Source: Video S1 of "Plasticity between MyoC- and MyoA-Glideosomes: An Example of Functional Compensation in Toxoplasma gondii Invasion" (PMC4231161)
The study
The authors examine the glideosome, the actomyosin machinery beneath the parasite surface that powers gliding motility, host cell invasion and egress. They tag, delete or deplete its components, including the motors myosin A and myosin C, in tachyzoites grown inside host cells.

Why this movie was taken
It is the wild-type control (label WT) for a companion movie of parasites lacking myosin C. Tachyzoites in a host cell culture are filmed during an induced egress assay. The fixed-cell egress assays use the calcium ionophore A23187; the inducer, its time of addition, the host cell type and the exact control strain are not stated for this movie. Single panel, greyscale transmitted light, no fluorescent marker. Recorded at two frames per second and played at 50; many consecutive frames look duplicated. The printed clock (minutes:seconds) runs from 00:00 to 04:22. Scale bar 10 µm.

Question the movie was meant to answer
How do wild-type parasites behave and move during the induced egress assay?

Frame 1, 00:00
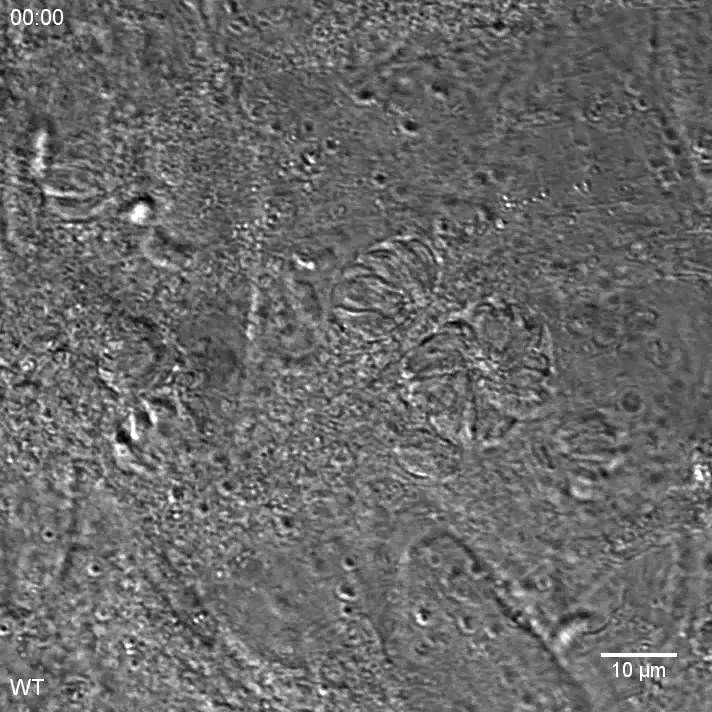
Most Toxoplasma tachyzoites are still packed inside host cells here, each group presumably enclosed by its parasitophorous vacuole. Two large rosettes lie side by side, the bigger about 20 µm across, with crescent-shaped parasites radiating from a granular centre. This arrangement comes from repeated rounds of division in which daughters stay joined at their basal ends around a residual body (PMC9613666), so their apical ends point outward. Smaller groups nearby are probably other vacuoles, less clearly in focus. Three high-contrast, tachyzoite-sized bodies lie outside any group, so a few parasites are probably already free.

In other work, a rise in parasite calcium, which an ionophore such as A23187 can force, triggers micronemes to release adhesins and a perforin-like protein that helps break the vacuole membrane. The glideosome then drives motion: myosin A, anchored to the inner membrane complex beneath the plasma membrane, pulls on actin coupled to the adhesins, pushing the parasite forward. Myosin C is known to concentrate near the basal pole. This control shows what parasites do when myosin C is present.

The main rosettes are ordered and intact, so they look pre-egress. A single frame cannot show whether the parasites are already moving, and because the time of induction is not given, calcium signalling may already have begun.

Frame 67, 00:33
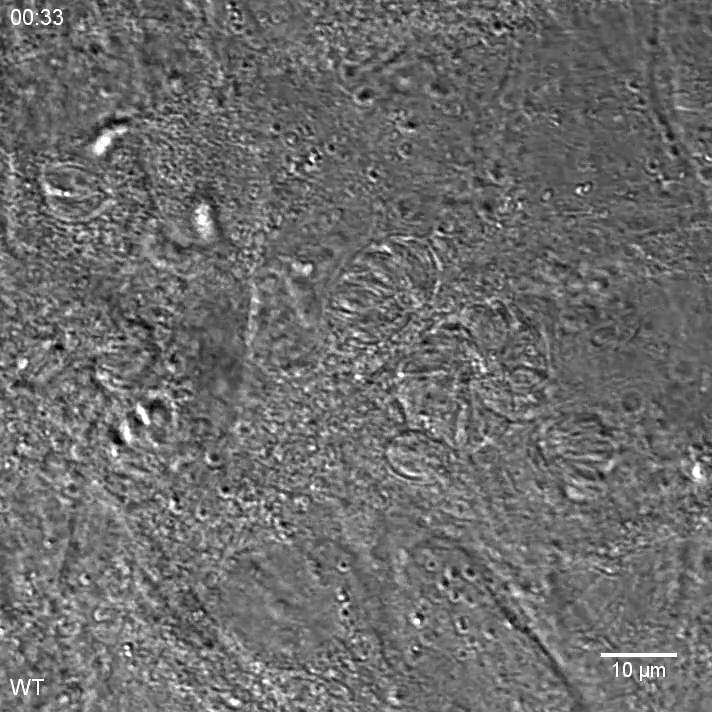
Three parasites are free of the vacuoles, and all of them travel while the rosettes hold still. These high-contrast bodies, each about one tachyzoite long, shift steadily. One rounds the top of a small vacuole that seems to hold two parasites, covering roughly 9 µm in 33 s, while another covers a similar distance but keeps changing orientation and apparent length. A third leaves the field.

Myosin-driven gliding could explain this, but all three shift in the same general direction, and the second seems to tumble. Passive drift in the medium is therefore a strong alternative, and their movement does not show that induced egress has begun.

The large rosettes stay together. Parasite outlines inside the bigger one have shifted and look less radial, which could be early stirring, but neighbouring vacuoles have sharpened too, so a focus change may account for it. No parasite visibly leaves a vacuole, so the intravacuolar population still looks pre-egress.

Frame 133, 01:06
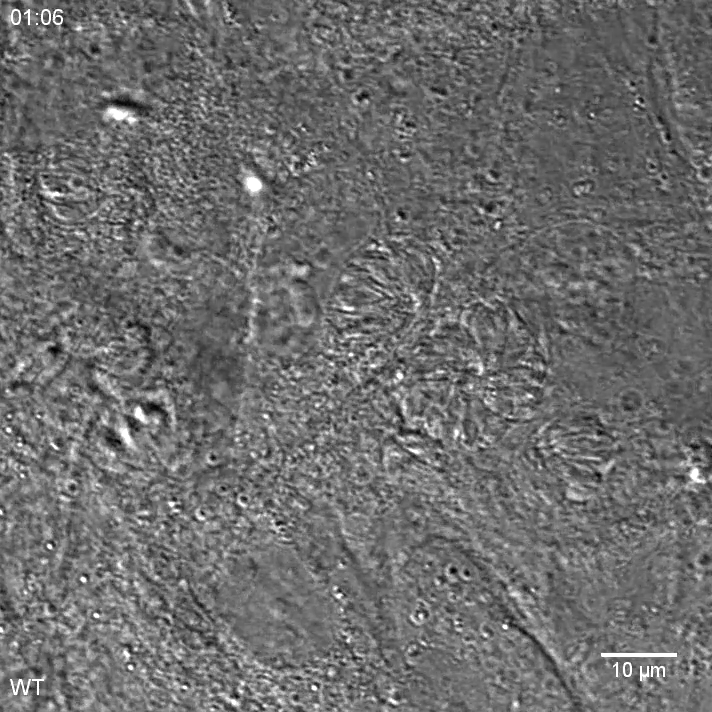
The two free parasites still in view now move out of step, which weakens the earlier idea that a common drift carries them. The one near the host cell border advances about 8 µm, mostly before 00:55, then stalls and shortens to a compact spot, probably because it tips end-on. The one above the two-parasite vacuole mainly pivots in place until 00:55, then travels a few micrometres while swinging round. Stop-start motion with reorientation would fit glideosome-driven gliding or twirling from an attached end, but a tethered parasite rocked by flow could look similar.

The large groups stay together, and no parasite visibly exits. Below the bigger rosette, a small vacuole loses its smooth oval outline after about 00:49. Parasites stirring inside it, or early permeabilisation of its membrane, could explain this; perforin-like protein is known to do the latter. Surrounding host texture changes too, so a focus shift remains possible, and egress is not yet shown.

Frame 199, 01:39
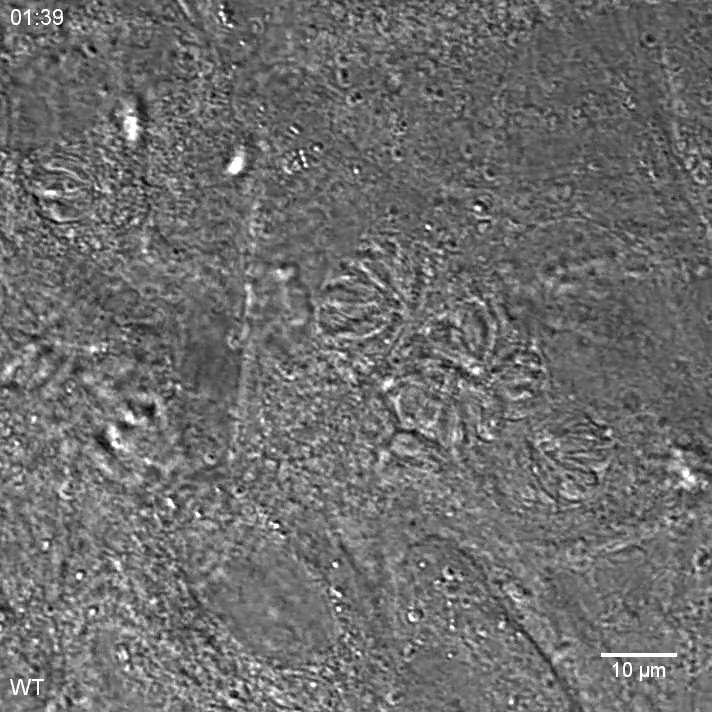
The free parasites keep turning without going far, more like twirling or a tethered cell than sustained gliding. The one near the host cell border lengthens again from its compact spot, confirming that it had tipped end-on. It advances roughly 4 µm by about 01:22, then slips back about 2 µm while rotating. The other swings from lying flat to upright and back through oblique angles, ending only 2-3 µm away. These reversals argue further against a single steady drift, though rocking by flow remains possible.

The bigger rosette now resolves into separate curved bundles around its centre, mostly after 01:22, and parasites in the adjoining rosette look more tightly bowed. Glideosome activity could be starting to bend and slide them within the vacuole, but several vacuoles change sharpness together, so a shifting focal plane may explain much of this. The small vacuole beneath regains part of its edge, weakening the earlier suggestion of permeabilisation. No parasite visibly exits.

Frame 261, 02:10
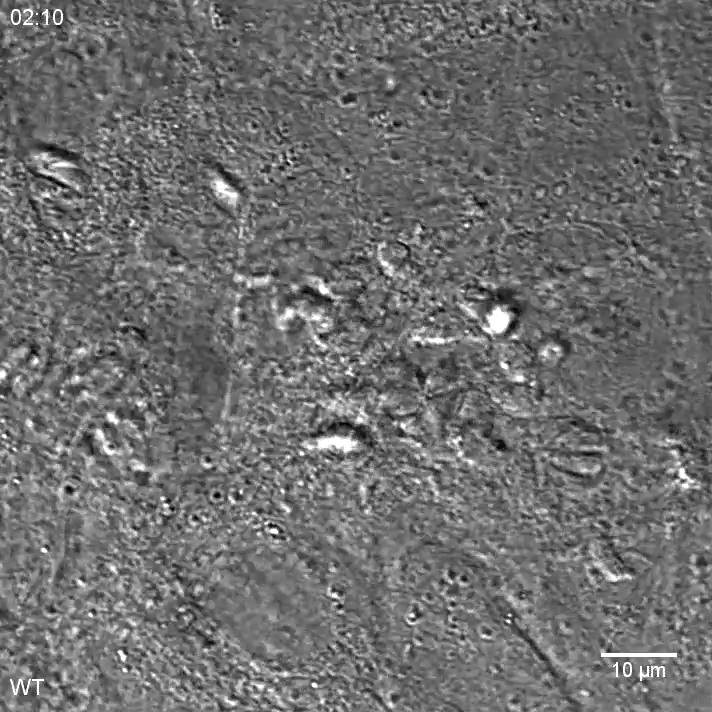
Egress is now under way, and it spreads through a group of neighbouring vacuoles within about 20 s. The adjoining rosette stirs first: its parasites begin to shift at about 01:40 while the other vacuoles and the host texture hold still. A refocus between 01:47 and 01:51 blurs everything, but afterwards the two rosettes and a third vacuole keep changing while the groups farther left stay still. The third vacuole's fan thins from about 01:53, a curved parasite emerges at the adjoining rosette's upper edge by 01:55, and the bigger rosette breaks up at about 02:00-02:05. By 02:10 high-contrast parasites lie beyond both sides of its former outline. One slender parasite can be followed out of the third vacuole from 02:03, ending roughly 8-10 µm away.

Such near-synchrony suggests a shared trigger, probably the calcium rise, activating microneme secretion and glideosome motility. These three vacuoles adjoin a large smooth oval whose edge becomes faintly outlined by about 02:00; it is probably a host nucleus, so they may share one host cell. Scattering in different directions favours active gliding over flow. Membrane rupture itself is not visible.

One earlier free parasite travels roughly 12 µm onto the two-parasite vacuole; the other mostly pivots.

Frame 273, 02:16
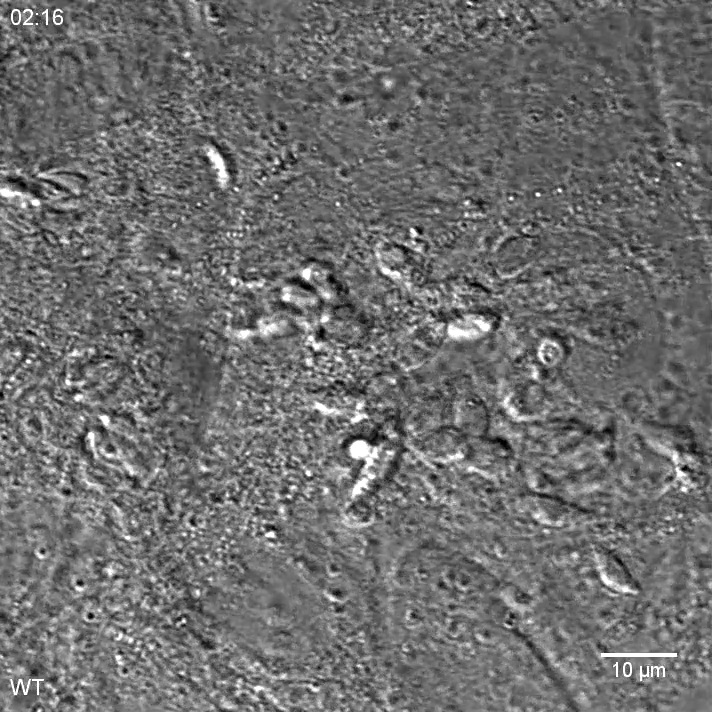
Egress continues second by second, with parasites leaving the disrupted rosettes singly and along different paths. On the outer side of the bigger rosette, the escapee lying flat tips up into a compact spot by 02:13 and stays there. Beside it, a second small spot appears at 02:12 and becomes a body about 10 µm long by 02:16, pointing away from the rosette. This could be another tachyzoite pushing out, or one simply tipping down into the focal plane. On the opposite side, the other escapee lays itself flat and shifts about 4 µm back toward the rosette, so movement is not purely outward.

Turning upright and flat again within seconds probably reflects glideosome traction at changing attachment points, although passive tumbling is possible. The partly emptied third vacuole loses its parallel stacking, and a spindle-shaped tachyzoite now lies along its edge.

The free parasite on the two-parasite vacuole moves off by about 6 µm, roughly 1 µm/s, leaving two crescents behind, so that vacuole has not visibly egressed.

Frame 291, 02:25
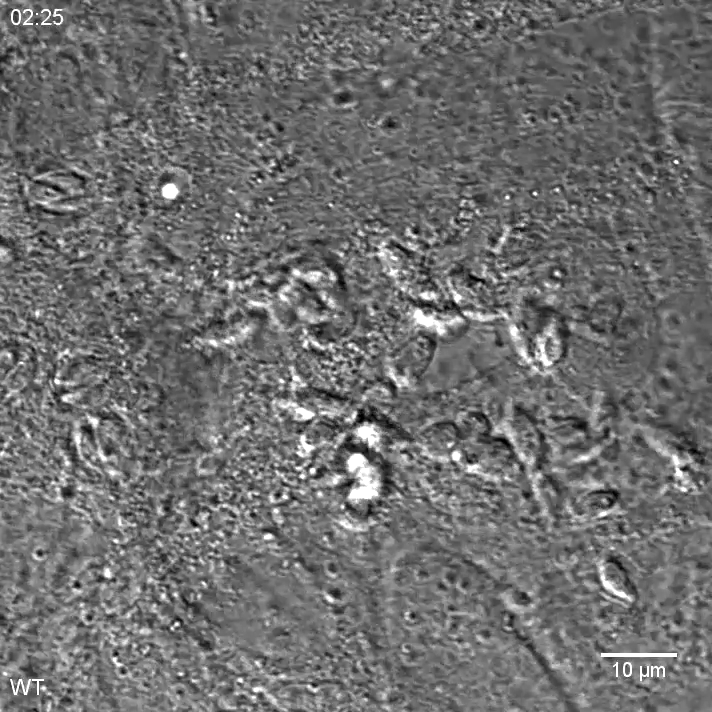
Egress has become dispersal, with loosened tachyzoites tilting, bending and travelling independently, as expected if each glideosome engages its own attachment points. The spindle-shaped parasite beside the partly emptied third vacuole shortens from about 8 to 5 µm: its leading tip gains only about 3 µm, mostly before 02:22, while its trailing end draws in by more, so it advances a little and then tips. A parasite seen end-on as a ring tips down and lengthens from about 02:20, ending beside another elongated body.

The elongated body on the bigger rosette's outer side curves by 02:19, but by 02:25 it and its neighbours form a compact, overlapping cluster. This favours bending and re-tilting over a clean exit, probably because traction acts on only part of the body, though crowding could also deform it. The vacated ground between the scattered parasites now looks smoother.

The free parasite near the host cell border moves roughly 7 µm and turns end-on; the other leaves the field. The two-parasite vacuole keeps its pair. The groups farther left stay clustered but slide together 1-2 µm away from the emptied rosettes, so the host cell carrying them is probably retracting.

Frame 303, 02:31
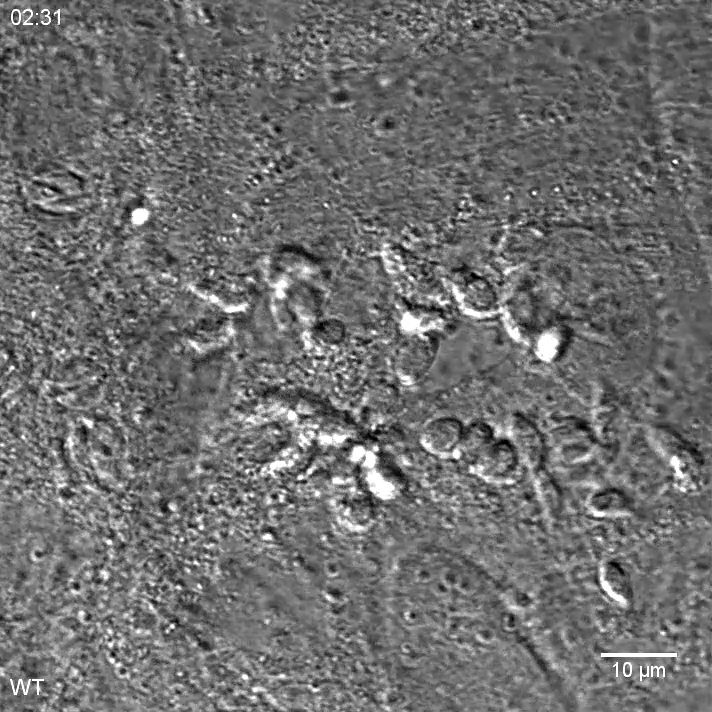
Dispersal continues in bursts, with some parasites pushing outward while others pause or re-tilt. In the cluster below the main vacated area, overlapping tachyzoites splay apart within about 3 s. By 02:28 several elongated bodies fan out from a common point, then change more slowly. Independent gliding from a shared anchorage would fit, perhaps basal ends still joined at the residual body or a narrow exit through host material, though neither is visible.

In the cluster nearest the free parasite, slender bodies separate toward the unoccupied host cytoplasm while their neighbours straighten and swing. Across the vacated area, another parasite shortens into a compact spot, probably tipping end-on. Several rounded profiles nearby sharpen. At about 5 µm they are wider than a typical tachyzoite end-on, so curled parasites or host membrane blebs are both possible.

The spindle-shaped parasite that had just advanced beside the third vacuole stalls, as in stop-start gliding. The free parasite moves about 5 µm, nearing the two-parasite vacuole, which still holds its pair.

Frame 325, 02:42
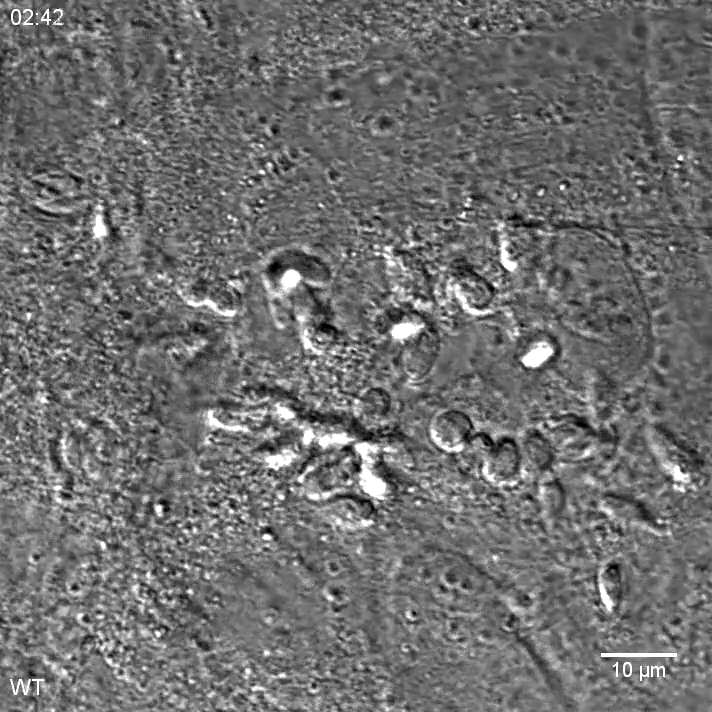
Freed tachyzoites still move in short bursts rather than streaming away. In the splayed lower cluster, one parasite extends about 5 µm outward by 02:33, then barely advances, as if its glideosome gained traction and lost it, or its base stayed held. In the cluster nearest the free parasite, one body points outward by 02:36, then swings back and shortens into a compact spot by 02:40, probably tipping end-on. The stalled spindle-shaped parasite below the third vacuole lies flat again by 02:38, advancing only a few micrometres.

The rounded profiles beside the lower cluster keep rounding up. The largest, oval before, is a smooth sphere about 5.5 µm wide by about 02:34, and a neighbouring slender profile gives way to rounded ones. This gradual rounding shifts the balance toward membrane blebs over curled parasites, plausibly from calcium overload or exit damage to the host.

The free parasite travels about 5 µm, mostly after 02:34, to beside the two-parasite vacuole, which still holds its pair.

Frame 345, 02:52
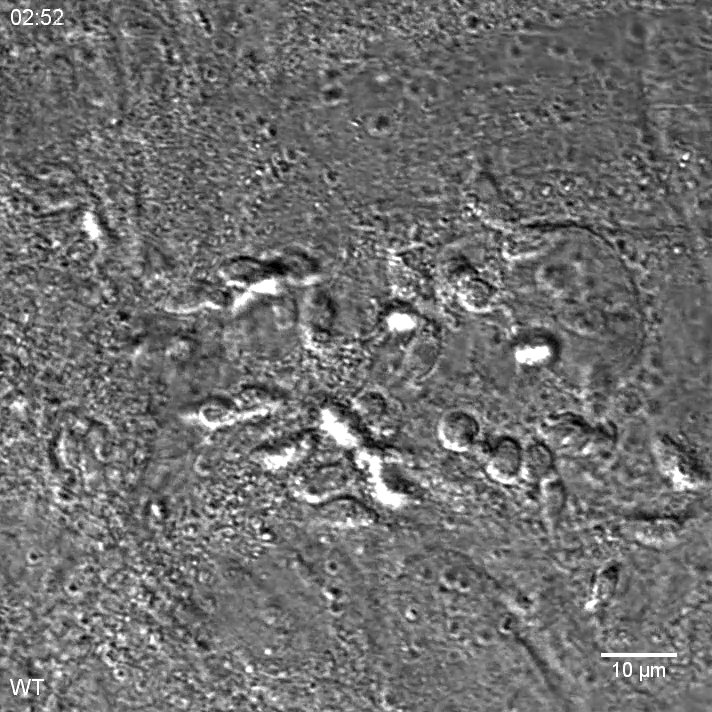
Much of the motility is now local turning, with parasites reorienting around fixed points. In the cluster nearest the free parasite, the end-on tachyzoite points successively in different directions from 02:43, becomes compact again by 02:50, then lies flat by 02:52, displaced about 4-5 µm outward. Such a sweep resembles twirling on an attached end before traction carries the body forward, although neighbours could also be pushing it. In the lower splayed cluster, one body swings obliquely between 02:47 and 02:50 while staying close to the others, which supports a shared anchorage.

At the far edge of the vacated area, beside the probable host nucleus, a bent parasite reaches outward from about 02:44, and by 02:51 a slender body is leaving that spot. The spindle-shaped parasite below the third vacuole turns and advances about 3 µm, while the rounded profiles hardly move, fitting blebs better than motile parasites.

The free parasite barely advances. Beside it, the two-parasite vacuole loses its clear oval outline from about 02:43 while surrounding host texture stays unchanged, so focus is an unlikely cause; its pair is probably starting to move apart, though no exit is visible.

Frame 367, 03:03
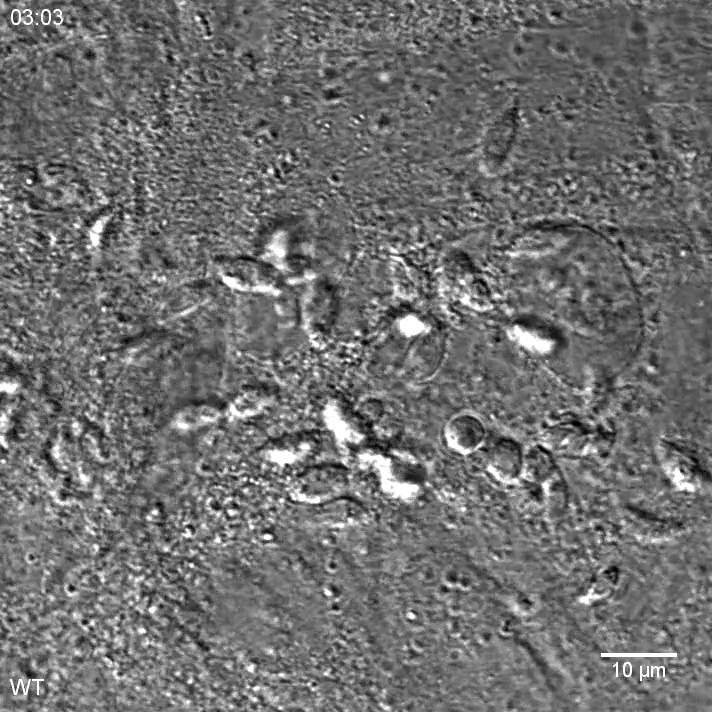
Most freed tachyzoites still pivot, but one now glides steadily away. The slender parasite that left the far edge of the vacated area, faint at 02:52, sharpens as it moves 6-7 µm along its long axis by 03:03, about 0.6 µm/s, while its neighbours barely shift. Sustained lengthwise travel is what glideosome traction passed backward along the body should produce, and it is harder to explain by drift.

In the cluster nearest the earlier free parasite, the flat-lying tachyzoite shortens and swings across its neighbour by about 02:57, then holds, uncovering a spindle-shaped body. In the lower cluster, one parasite tips into a compact spot by 02:57-02:59 and lies back down by 03:01 without leaving, again suggesting a held end. The pale sphere keeps its size and place, consistent with a bleb.

Egress may also be starting elsewhere, about a minute after the rosettes broke up. The two-parasite vacuole keeps rearranging: its two parallel outlines are replaced by shorter curved ones. In the farthest-left group, high-contrast bodies show from about 02:55, as tachyzoites look when they tip up or come free. Neither exit can be followed.

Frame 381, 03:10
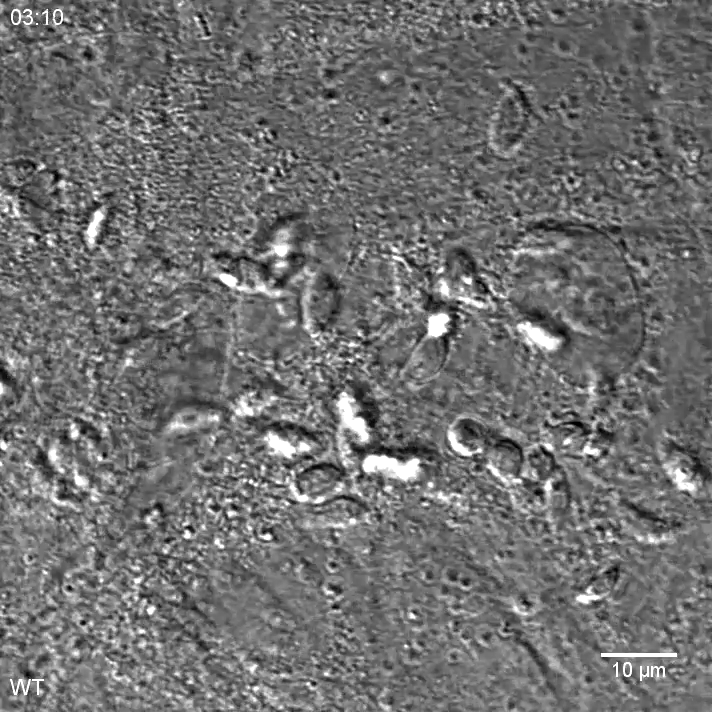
A freed tachyzoite in the vacated area now seems to be dragging membrane. The parasite, seen end-on as a compact spot, creeps 3-4 µm sideways at roughly 0.5 µm/s while a thin-walled, rounded profile attached beneath it narrows from nearly 10 µm across to a teardrop about half as wide, tapering to the parasite. Traction on vacuole or host membrane still stuck to its adhesins would stretch it this way, but the profile could instead be a second, out-of-focus tachyzoite turning edge-on while joined at one end.

In the lower cluster, a bent parasite straightens and swings its outer end round until it lies flat by 03:10, its inner end still near its upright neighbour. This again fits a held end, with motility producing rotation rather than escape.

The parasite gliding beyond the rosettes slows, adding only about 2 µm and appearing broader, perhaps by rolling. The earlier free parasite straightens and pivots in place. The pale sphere stays put, as a bleb would.

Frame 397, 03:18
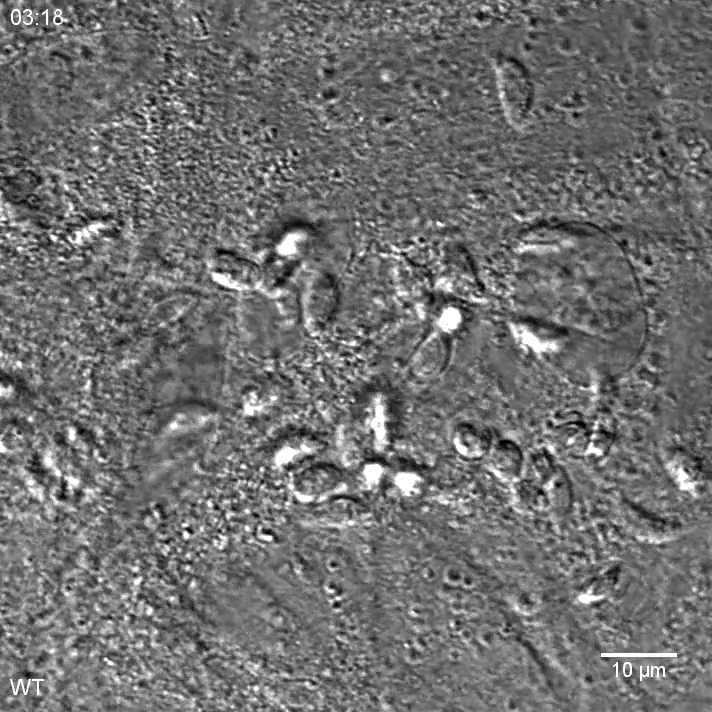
Freed tachyzoites still work against fixed points, but glider and pivoting parasites now differ clearly. The parasite beyond the rosettes surges about 2.5 µm lengthwise by 03:12, over 1 µm/s, then creeps another micrometre. It becomes slender and curved again, so its earlier slowing was a pause in stop-start gliding, probably intermittent traction.

In the lower cluster, the upright parasite shifts sideways 3-4 µm, mostly after 03:15. Meanwhile its flat neighbour pinches in the middle and resolves into two compact spots spanning about the same length. Two overlapping parasites tipping end-on would explain this, so the single swinging body described at 03:10 may have been two; one parasite arching its middle out of focus is also possible.

The compact parasite with the teardrop profile creeps about 1.5 µm. The profile follows without stretching further, which supports attachment but not whether it is membrane or a second tachyzoite.

The earlier free parasite bends and swings nearly flat by 03:18, losing contrast, perhaps settling nearer the host surface.

